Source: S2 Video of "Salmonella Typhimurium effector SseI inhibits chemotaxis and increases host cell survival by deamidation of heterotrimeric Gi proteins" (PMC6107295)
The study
The authors ask what SseI, a protein that Salmonella injects into host cells through its SPI-2 type III secretion system, does biochemically inside host cells, and what this means for host cell signalling, survival and migration.

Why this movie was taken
It tests SseI alone, without bacteria. Mouse bone-marrow-derived dendritic cells were transfected to express wild type SseI (left panel) or SseI-C178A, a mutant with a catalytic cysteine replaced (right panel). The cells were embedded in a 3D bovine collagen gel, with the chemokine CCL19 applied to form a gradient; the wedge at the right is widest and darkest at the top, apparently the high-CCL19 side. Grey is a transmitted-light image. Green probably marks transfected cells (GFP), but the caption does not say so. Coloured dots and lines are tracks of selected cells. The movie covers 4 h in 120 frames, so about 2 min per frame (inferred). There is no printed clock or scale bar.

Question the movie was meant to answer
How do dendritic cells expressing each form of SseI move in a CCL19 gradient, in path, direction and speed?

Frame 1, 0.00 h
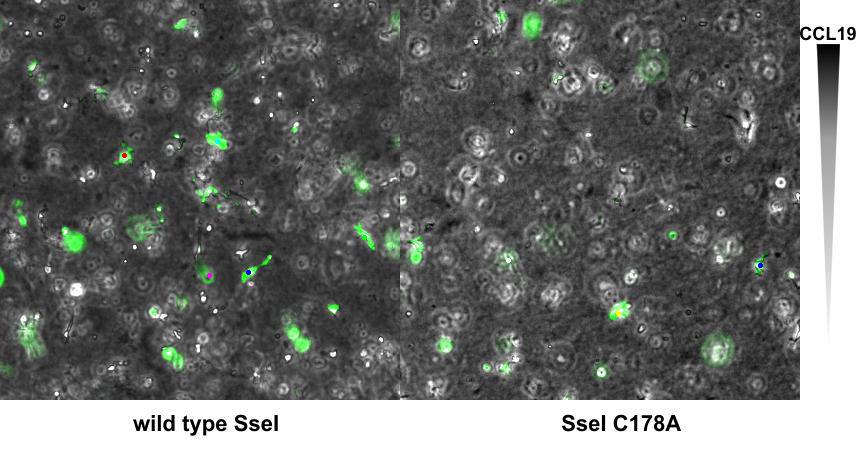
These mouse dendritic cells are suspended in a collagen mesh that stands in for the tissue they cross on their way to lymph nodes. In mature dendritic cells, CCL19 is known to bind CCR7, which activates Gi proteins. Uneven signalling across the cell then polarises actin toward the source, while actomyosin contraction squeezes the body and nucleus through matrix pores, with little need for integrin adhesion. The C-terminal part of SseI resembles the Pasteurella toxin PMT and needs the matching cysteine, C178, to act (PMC2777311); PMT deamidates a glutamine in G protein alpha subunits, including Gαi, and locks them active (PMC3202810). SseI acting on Gαi in the same way could leave a cell able to move but poor at reading a gradient. SseI also binds the migration regulator IQGAP1, but C178A keeps that binding (PMC2777311), so this comparison asks what the catalytic cysteine adds.

The cells start in mixed states. In the wild type panel, one tracked cell is already polarised, with a long process angled partly toward the CCL19 side, another carries short protrusions on several sides, and one is round without an obvious front. Other presumed GFP-positive cells are rounded, so they may be unpolarised, poorly mature or dying. The tracked C178A cells are compact, with irregular outlines. Unlabelled cells, probably not transfected, share both gels, many blurred at other depths. No track lines exist yet, and shape alone cannot establish motion or chemotaxis.

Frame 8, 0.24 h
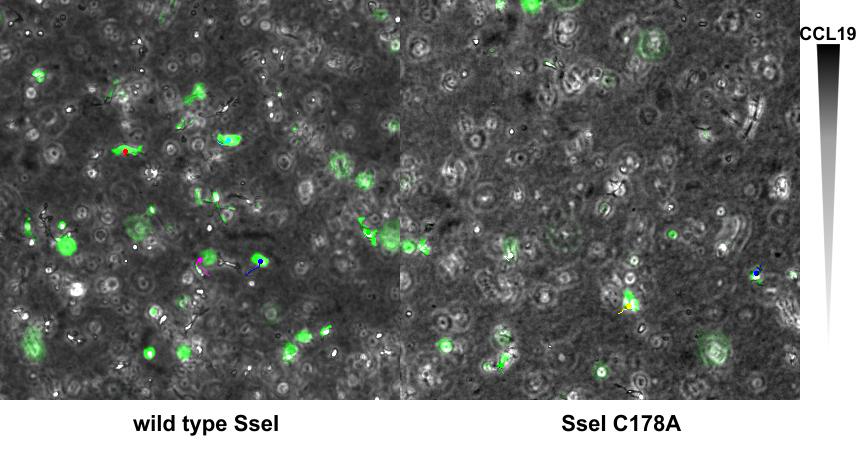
The wild type SseI cells can still remodel their cytoskeleton and move, but over these 14 minutes they show no shared direction. The cell that began with a long process draws its body up into the space that process had reached and becomes compact, as expected if a protruding front is followed by actomyosin contraction of the rear. Its step is partly toward CCL19. The cell with several short protrusions resolves them into one long axis lying across the gradient, yet its centre hardly moves, so extension and retraction are probably balanced between its ends. A neighbour elongates and shifts sideways. The rounded cell moves mostly up-gradient without an obvious elongated front, so roundness does not mean immobility, and a fifth cell near the panel boundary bends its long body with little travel.

The C178A cells also diverge: one stretches and edges up-gradient, another slips slightly away, a third edges up obliquely and the fourth hardly moves. Motility is therefore present in both panels, but the tracks are too short to separate steering from random exploration.

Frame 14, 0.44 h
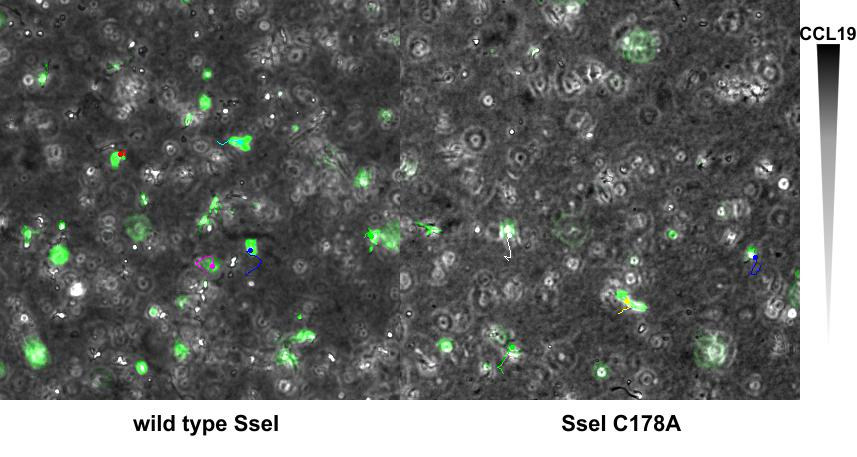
Wild type SseI cells keep building and dismantling fronts without settling on a common direction. The cell stretched across the gradient breaks its stalemate: one end bends away from CCL19, the other retracts, and its body gathers into the bent end, so actomyosin contraction probably works while the choice of front ignores the source. Its neighbour keeps moving sideways and then splits its leading edge into two lobes. The rounded cell circles back, with almost no net progress, and the cell near the panel boundary breaks its long axis into several lobes in place. One cell does advance up-gradient, but by a sharp turn rather than a straight run.

The C178A cells begin to look more aligned. The one that had slipped away reverses toward CCL19, and two others also move up-gradient. The fourth mainly elongates diagonally, with little net travel. This fits CCR7 steering being better preserved without the catalytic cysteine, but with five selected wild type cells, four mutants and about 12 minutes, chance remains possible.

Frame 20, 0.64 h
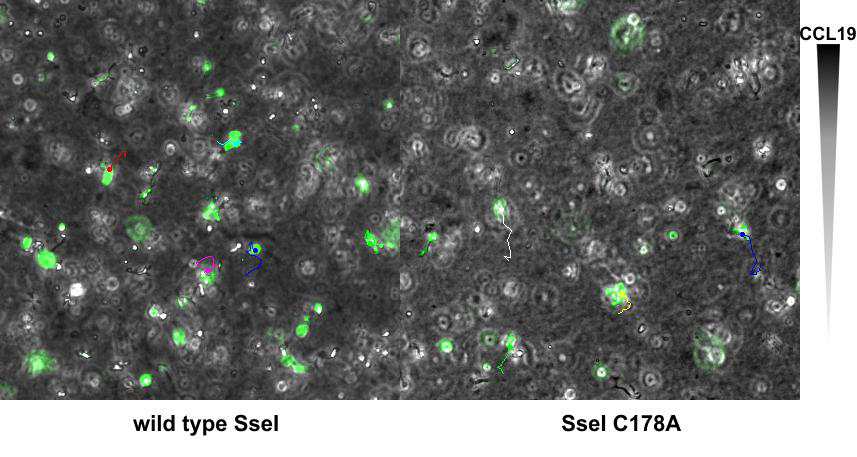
Wild type SseI cells can still hold a polarity axis, but not one set by CCL19. The cell that turned away from the source keeps going that way, briefly sending out several lobes before it stretches along its path again. A steady run in the wrong direction suggests that the actin and myosin machinery works while the link from CCR7 to front placement is weak. The neighbour with the split leading edge withdraws its lobes, becomes compact and slips back slightly, as if competing fronts cancelled. The earlier up-gradient cell lengthens briefly, then shortens with almost no progress, and the rounded cell drifts slightly away from the source.

Two C178A cells extend their runs toward CCL19, which strengthens the hint of steering. The diagonal cell pulls in its long end and bunches up slightly nearer the source, while the fourth nearly stalls. The mutant's advantage is therefore in direction, but is not yet uniform among these few cells.

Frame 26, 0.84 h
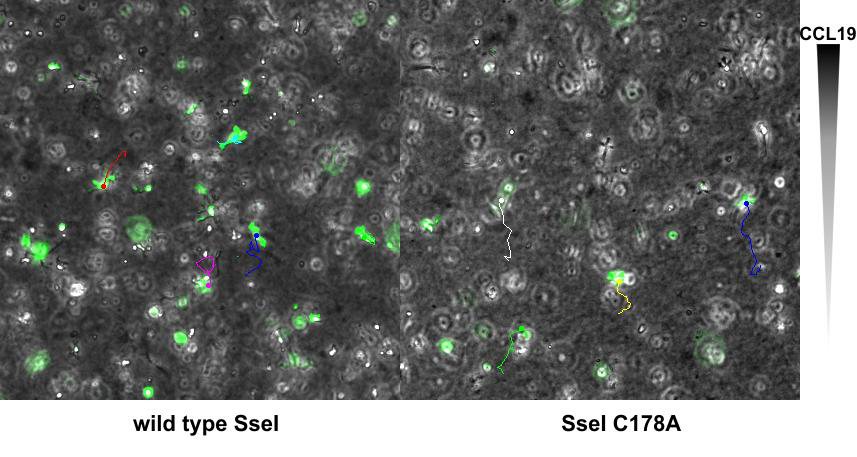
The C178A cells now share a direction: all four tracked cells gain ground toward CCL19, the most consistent sign so far that their CCR7 signal still places the front. The fastest keeps up a nearly straight run. The formerly diagonal, bunched-up cell converts its stored shape change into a clear up-gradient step, and the formerly stalled cell moves up and sideways. The other earlier runner slows: it stretches a new axis toward the source, though its body advances only a little. An untracked neighbour pulls in a trailing process and shifts up-gradient too, probably by rear contraction, before sending a protrusion sideways.

The wild type SseI cells remain scattered. One persists away from CCL19, the rounded cell closes its loop and drifts down-gradient, and the split-front cell reshapes with little travel. One does lengthen and step toward the source, so up-gradient movement is not abolished. Wild type SseI therefore seems to weaken coordination with the gradient more than protrusion itself, although selected tracks cannot prove this.

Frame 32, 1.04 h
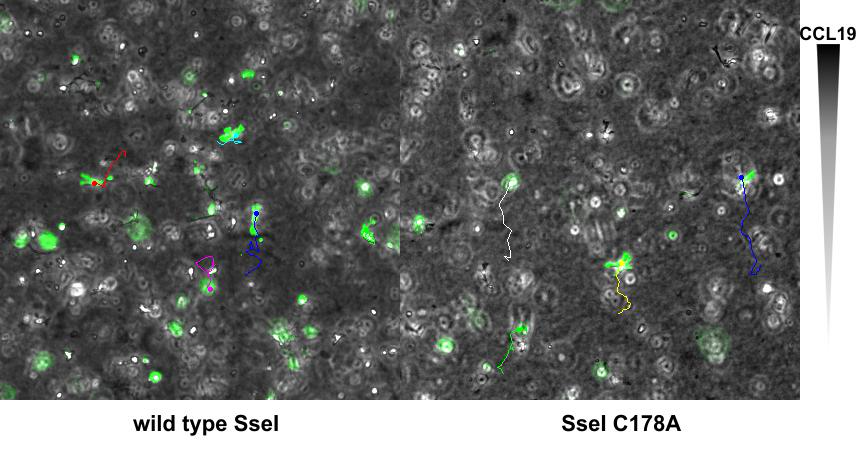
The wild type SseI cell that had persisted away from CCL19 now loses that axis. It puts out new protrusions across the gradient, stretches sideways with several fingers at one end, and moves its body only slightly that way. Its wrong-way run was therefore not a fixed polarity. Local actin activity probably picks a new front, with CCL19 having little say. The split-front cell shortens and turns lobed again with almost no travel, and the rounded cell nearly stalls.

One wild type cell argues against a complete block: it lengthens along the gradient and steps toward CCL19 about as far as the advancing mutants. In doing so it leaves a small labelled fragment at its rear, which does not follow, probably because the tail stuck to the matrix and tore off. The step could be residual CCR7 steering, low SseI expression or chance.

Three C178A cells extend their up-gradient runs. One does so while fanning out several lobes, so branching need not prevent steering when one direction wins. The cell that had just moved up and sideways pauses, so last interval's unanimity does not hold, but the mutant's shared direction does.

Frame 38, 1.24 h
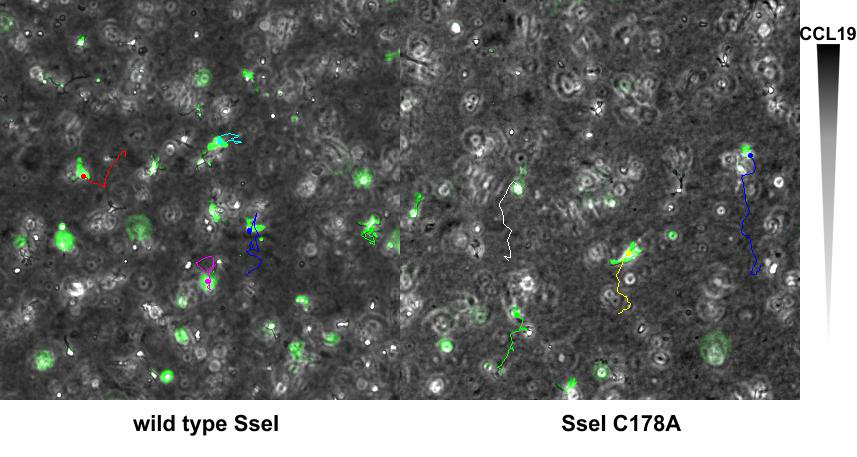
The wild type SseI cell that seemed to steer toward CCL19 loses its front: it withdraws its up-gradient end, rounds up lower down within minutes, then sprouts several short protrusions. Its earlier "step" was therefore partly extension, and weaker evidence for residual CCR7 steering than I suggested. The cell stretched across the gradient pulls its fingers together, moves its body slightly sideways and up, and ends with a short process toward the source, which is not yet a run. The split-front cell finally travels, but sideways and slightly away from CCL19, stretching along that path. Contractility and protrusion still work; what fails is probably keeping a front on the source side.

Three C178A cells gain ground up-gradient. The fanned-out one merges its lobes into one diagonal axis and advances along it, as expected if one front suppresses its rivals. Another corrects a brief sideways turn. The fourth stalls, so the mutant's steering still includes pauses.

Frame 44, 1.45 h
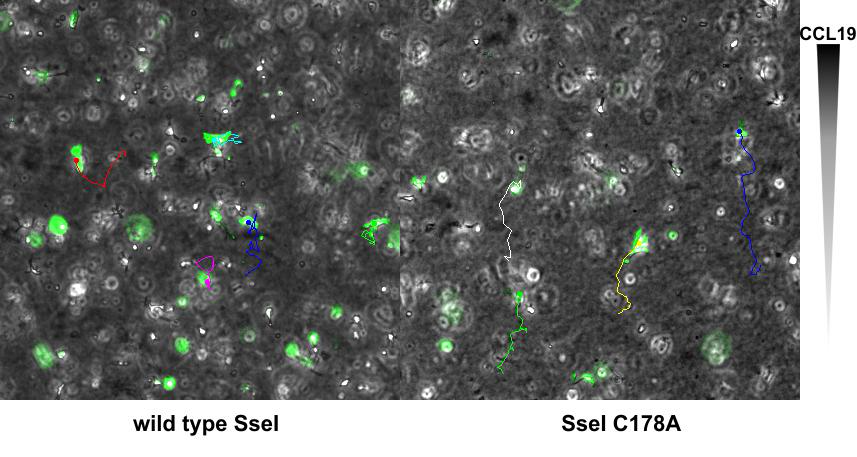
A C178A cell beside the panel boundary, untracked, shows a full movement cycle toward CCL19: it extends a slender front up-gradient, draws its rear after it, then gathers into a compact, lobed body nearer the source. This probably reflects actin-driven protrusion followed by actomyosin contraction. Three tracked C178A cells also advance. One converts its broad spread into an up-gradient diagonal axis, and its thinned tail leaves a small labelled fragment behind, so rear tearing occurs with the mutant as well as with wild type SseI. The fourth makes a small back-and-forth excursion with no net gain, so it retains motility but not steady progress.

Among wild type SseI cells, the one that had just put out a process toward the source now follows it with a real step, so occasional up-gradient movement persists. The earlier split-front cell broadens across the gradient with little travel; two others hardly advance. The fifth, near the boundary, merges many fingers into a sideways arc without a matching run. Protrusion remains vigorous, but probably poorly tied to the CCL19 side.

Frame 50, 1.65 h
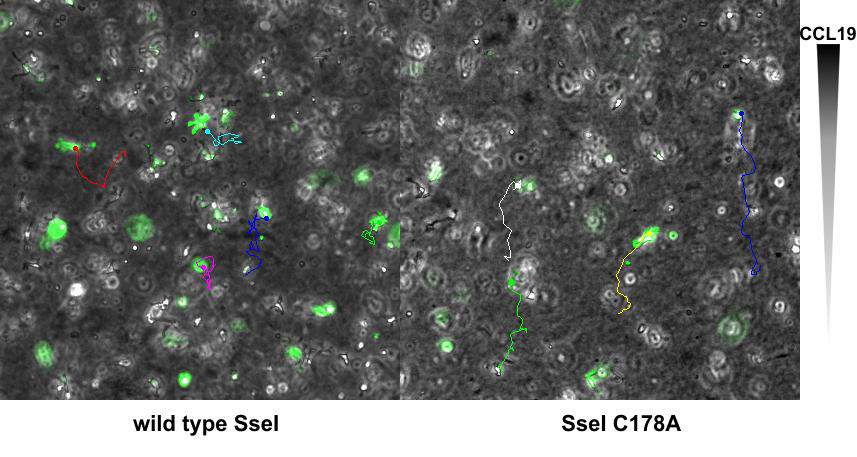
Several wild type SseI cells now gain some ground toward CCL19, so the contrast with C178A narrows over these 12 minutes. The split-front cell resolves its broad shape: one end bends up-gradient, the rear follows obliquely, and the body bunches into short lobes. The cell that had stepped toward the source rises slightly further but then stretches across the gradient. Another slips sideways, and the rounded cell rises, but only back over old ground. Wild type SseI therefore allows short up-gradient moves; what seems weak is probably keeping that axis. Two untracked wild type cells converge into one outline, through contact or overlap in depth.

C178A cells differ mainly in persistence. Two extend their long up-gradient runs, a third advances a little along its diagonal axis, and the fourth again stalls. The untracked cell by the boundary extends sideways, redirects that process up-gradient, then draws its rear in, consistent with a front corrected by CCR7 signalling.

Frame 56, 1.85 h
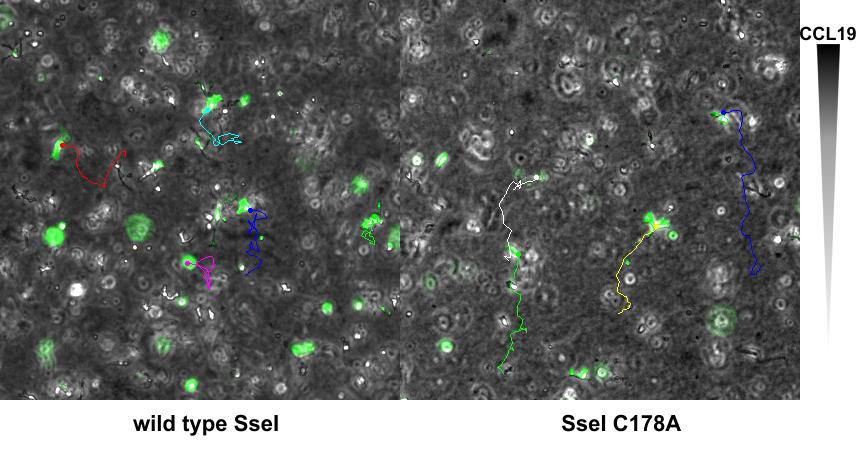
The mutant's steering now looks less strict: the leading C178A cell, after its long run toward CCL19, turns sideways with almost no further gain, and another bends mostly across the gradient. A collagen obstacle, local flattening of the gradient or CCR7 desensitisation could each do this; the movie cannot separate them. A third C178A cell makes a clear up-gradient step, while the diagonal one advances slightly and fans its front into lobes.

Among wild type SseI cells, the split-front cell makes its best step toward CCL19, so sustained up-gradient movement is possible. Another extends up and sideways, then withdraws that end and protrudes on the opposite side, barely gaining ground. The cell stretched across the gradient swings its axis toward the source but shifts mainly sideways. The many-fingered cell sends out a slender up-gradient process that its body does not follow, so extension is again uncoupled from travel. The two converged cells separate within minutes, so they had not fused.

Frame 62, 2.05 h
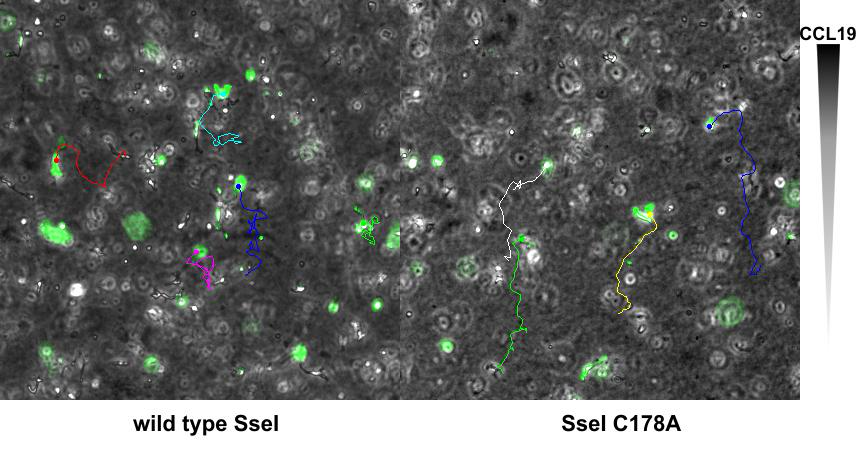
The strongest steps toward CCL19 now come from wild type SseI cells, so the effector does not abolish up-gradient movement. One makes a clear advance as a compact oval body. The earlier split-front cell moves up, extends across the gradient, then gathers its body into that extension and ends lobed. Both runs fit front protrusion followed by rear contraction, but whether CCR7 chose the front is uncertain. The once wrong-way cell again turns down-gradient, the many-fingered cell remodels with only a small sideways shift, and the rounded cell steps up and sideways, still near its own path. An untracked rounded wild type cell comes to share one stretched outline with a dimmer labelled cell beside it, by contact or overlap in depth rather than certain spreading.

Three C178A cells gain modest ground up-gradient, one while fanning its front out. The leader, now compact, turns away from CCL19, extending last interval's sideways turn into a real reversal. The mutant's advantage therefore lies in longer cumulative runs, not in every step.

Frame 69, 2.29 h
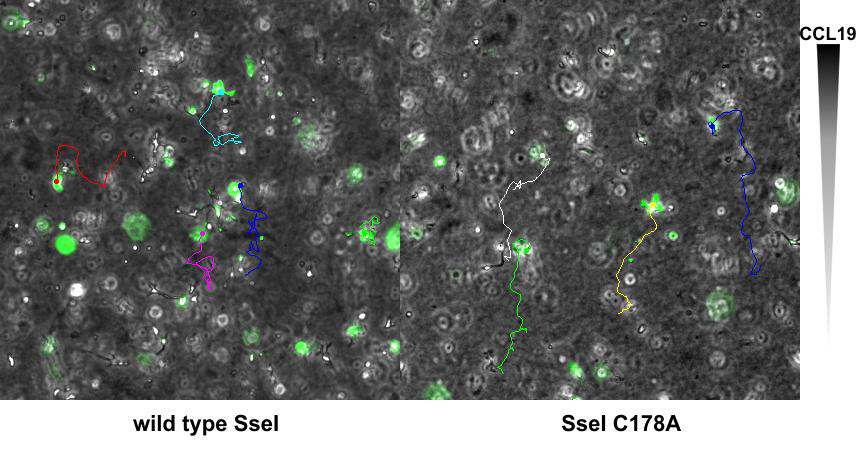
The cells now travel little in most cases, and up-gradient steps no longer separate the groups. The wild type SseI cell that had advanced as an oval stalls, so its run toward CCL19 was not sustained. The once wrong-way cell keeps moving down-gradient, while the former split-front cell stretches and regathers its lobes in place. Two compact untracked neighbours also shift well away from CCL19; cells nearby hold position, so misdirected migration is likelier than gel movement. The large stretched outline resolves into a bright round cell and a dimmer neighbour that draws away from it, so much of that apparent spreading was probably two cells together.

The rounded tracked cell makes one of the larger climbs of this interval, again without an obvious elongated front.

Two C178A cells gain modest ground, one pulling its fan into a compact, spiky shape, but the leader stalls and another slips back. The mutant's lead now rests on earlier runs, and its steering may be fading as the gradient or CCR7 response changes.

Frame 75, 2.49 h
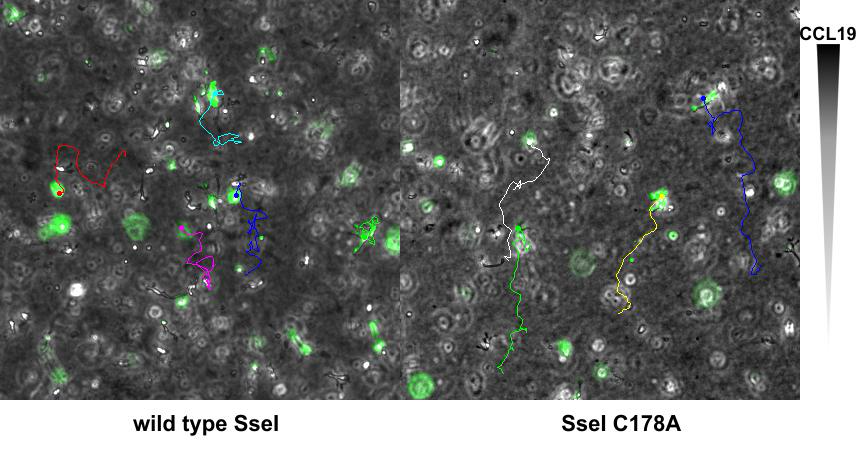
The C178A cells regain their shared direction, which weakens my suggestion that their steering was fading. The leader reverses its detour and makes the clearest step toward CCL19, now passing its earlier high point, while a second moves obliquely up-gradient and a third gains a little. The fourth, which had slipped back, changes from a compact ring to a body stretched along the gradient, its front leading up-gradient ahead of a lagging rear, and more than recovers its lost ground. Turns and stalls followed by recovery suggest that CCR7 still corrects the front after an obstacle or a lapse in polarity.

The wild type SseI cells scatter again. The former oval slips back from CCL19, the once wrong-way cell continues down-gradient, and the rounded one moves mainly sideways. The former split-front cell aligns with the gradient without advancing, and the many-fingered cell lengthens obliquely. The untracked bright round cell shifts up-gradient while the dim neighbour again lies against it, so its broader outline need not mean that it spread. Shape change thus remains active among the tracked cells, but is probably poorly coupled to the gradient.

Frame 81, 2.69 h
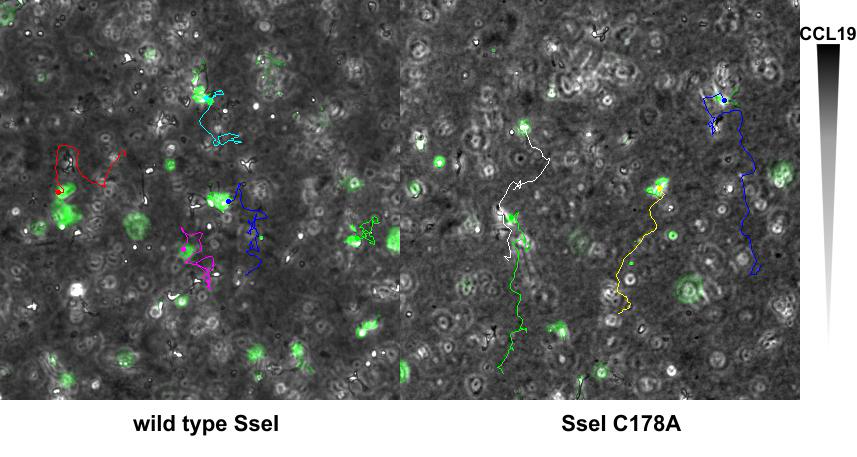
The C178A cells mostly keep CCL19 in control of the front: three of the four gain ground up-gradient, including the cell that had stretched that way, whose body now follows its front, as expected if rear contraction completes the step. The leader instead moves sideways, back toward the place where it first left its run. Because its detours cluster there, a local matrix barrier or flattened gradient is a plausible cause, though CCR7 desensitisation is not excluded.

No tracked wild type SseI cell makes a clear step toward CCL19. The rounded cell drops back down-gradient. The former oval slips sideways and down until its outline merges with a spiky labelled neighbour, so the lobes now around it cannot all be its own; contact may be guiding it. The many-fingered cell gathers into a few blunt lobes and finally shifts its body, but across the gradient. The once wrong-way cell stalls as an untracked neighbour moves up to touch it. A pair of untracked cells pass through one rounded outline and draw out again into a dumbbell, probably meeting rather than one cell contracting. Cumulative direction, not motility, still separates the panels.

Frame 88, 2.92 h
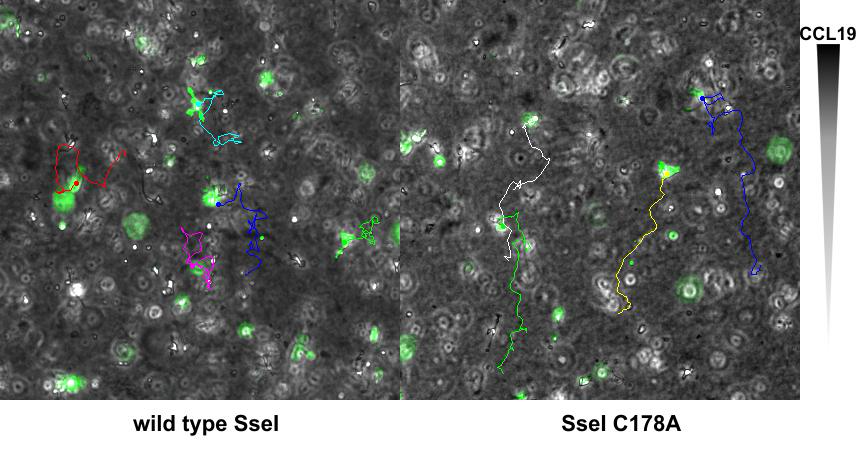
The C178A cells split between steering and searching, so the mutant's control of its front is again incomplete. One makes a clear step toward CCL19 and then spreads a broad front on that side; another gains slightly. A third slips sideways and back, and the leader shuttles back across the gradient over nearly the same ground. That repeated patrol at one level fits a matrix barrier or a locally flat CCL19 signal better than lost motility.

Wild type SseI cells still remodel without sustained up-gradient travel. The many-fingered cell stretches obliquely away from CCL19, then gathers its mass at the other end, leaving a thin process, so contraction did not follow that extension. The former oval and its spiky neighbour now share one compact outline, which drifts sideways and slightly down, so neither cell's own shape can be read. The rounded cell drops farther down-gradient. The former split-front cell lengthens along the gradient but drifts slightly back. The once wrong-way cell turns sideways and slightly toward CCL19 beside its touching neighbour; contact, rather than CCR7, may have redirected it.

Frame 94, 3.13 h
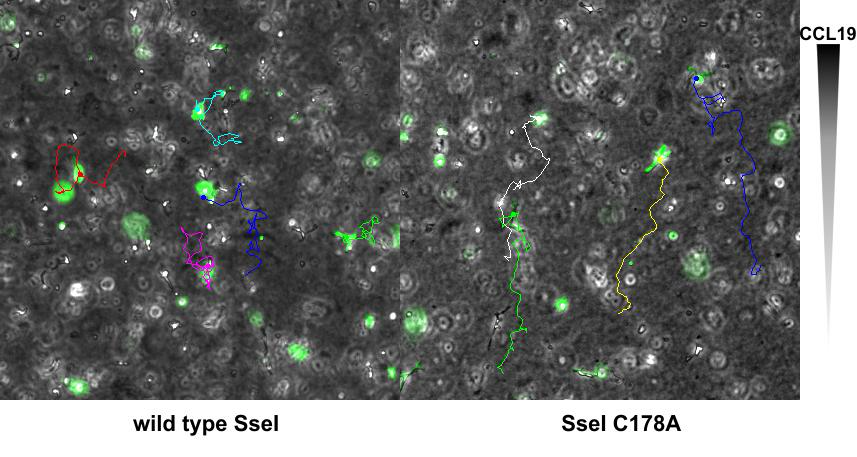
The leading C178A cell breaks out of its patrol and steps clearly toward CCL19, to its highest point so far. Its earlier shuttling therefore probably reflected a search around a local matrix barrier, and lasting CCR7 desensitisation becomes less likely. Another mutant converts its broad up-gradient front into a narrower body that advances, consistent with one protrusion winning and the rear following. A third moves obliquely up and regains the ground it had lost, while the fourth mostly reshapes, so steering remains intermittent.

No tracked wild type SseI cell makes a comparable advance. The joined outline of the former oval and its neighbour, now smooth and bulky, slides mainly across the gradient. The former split-front cell shortens and slips slightly back, and the rounded cell moves sideways. The many-fingered cell withdraws its trailing process, bunches up, then branches again almost in place: protrusion is renewed without a lasting front. The once wrong-way cell lengthens along the gradient and edges up beside its neighbour, which remains a smooth ball. Contact could be guiding that small shift.

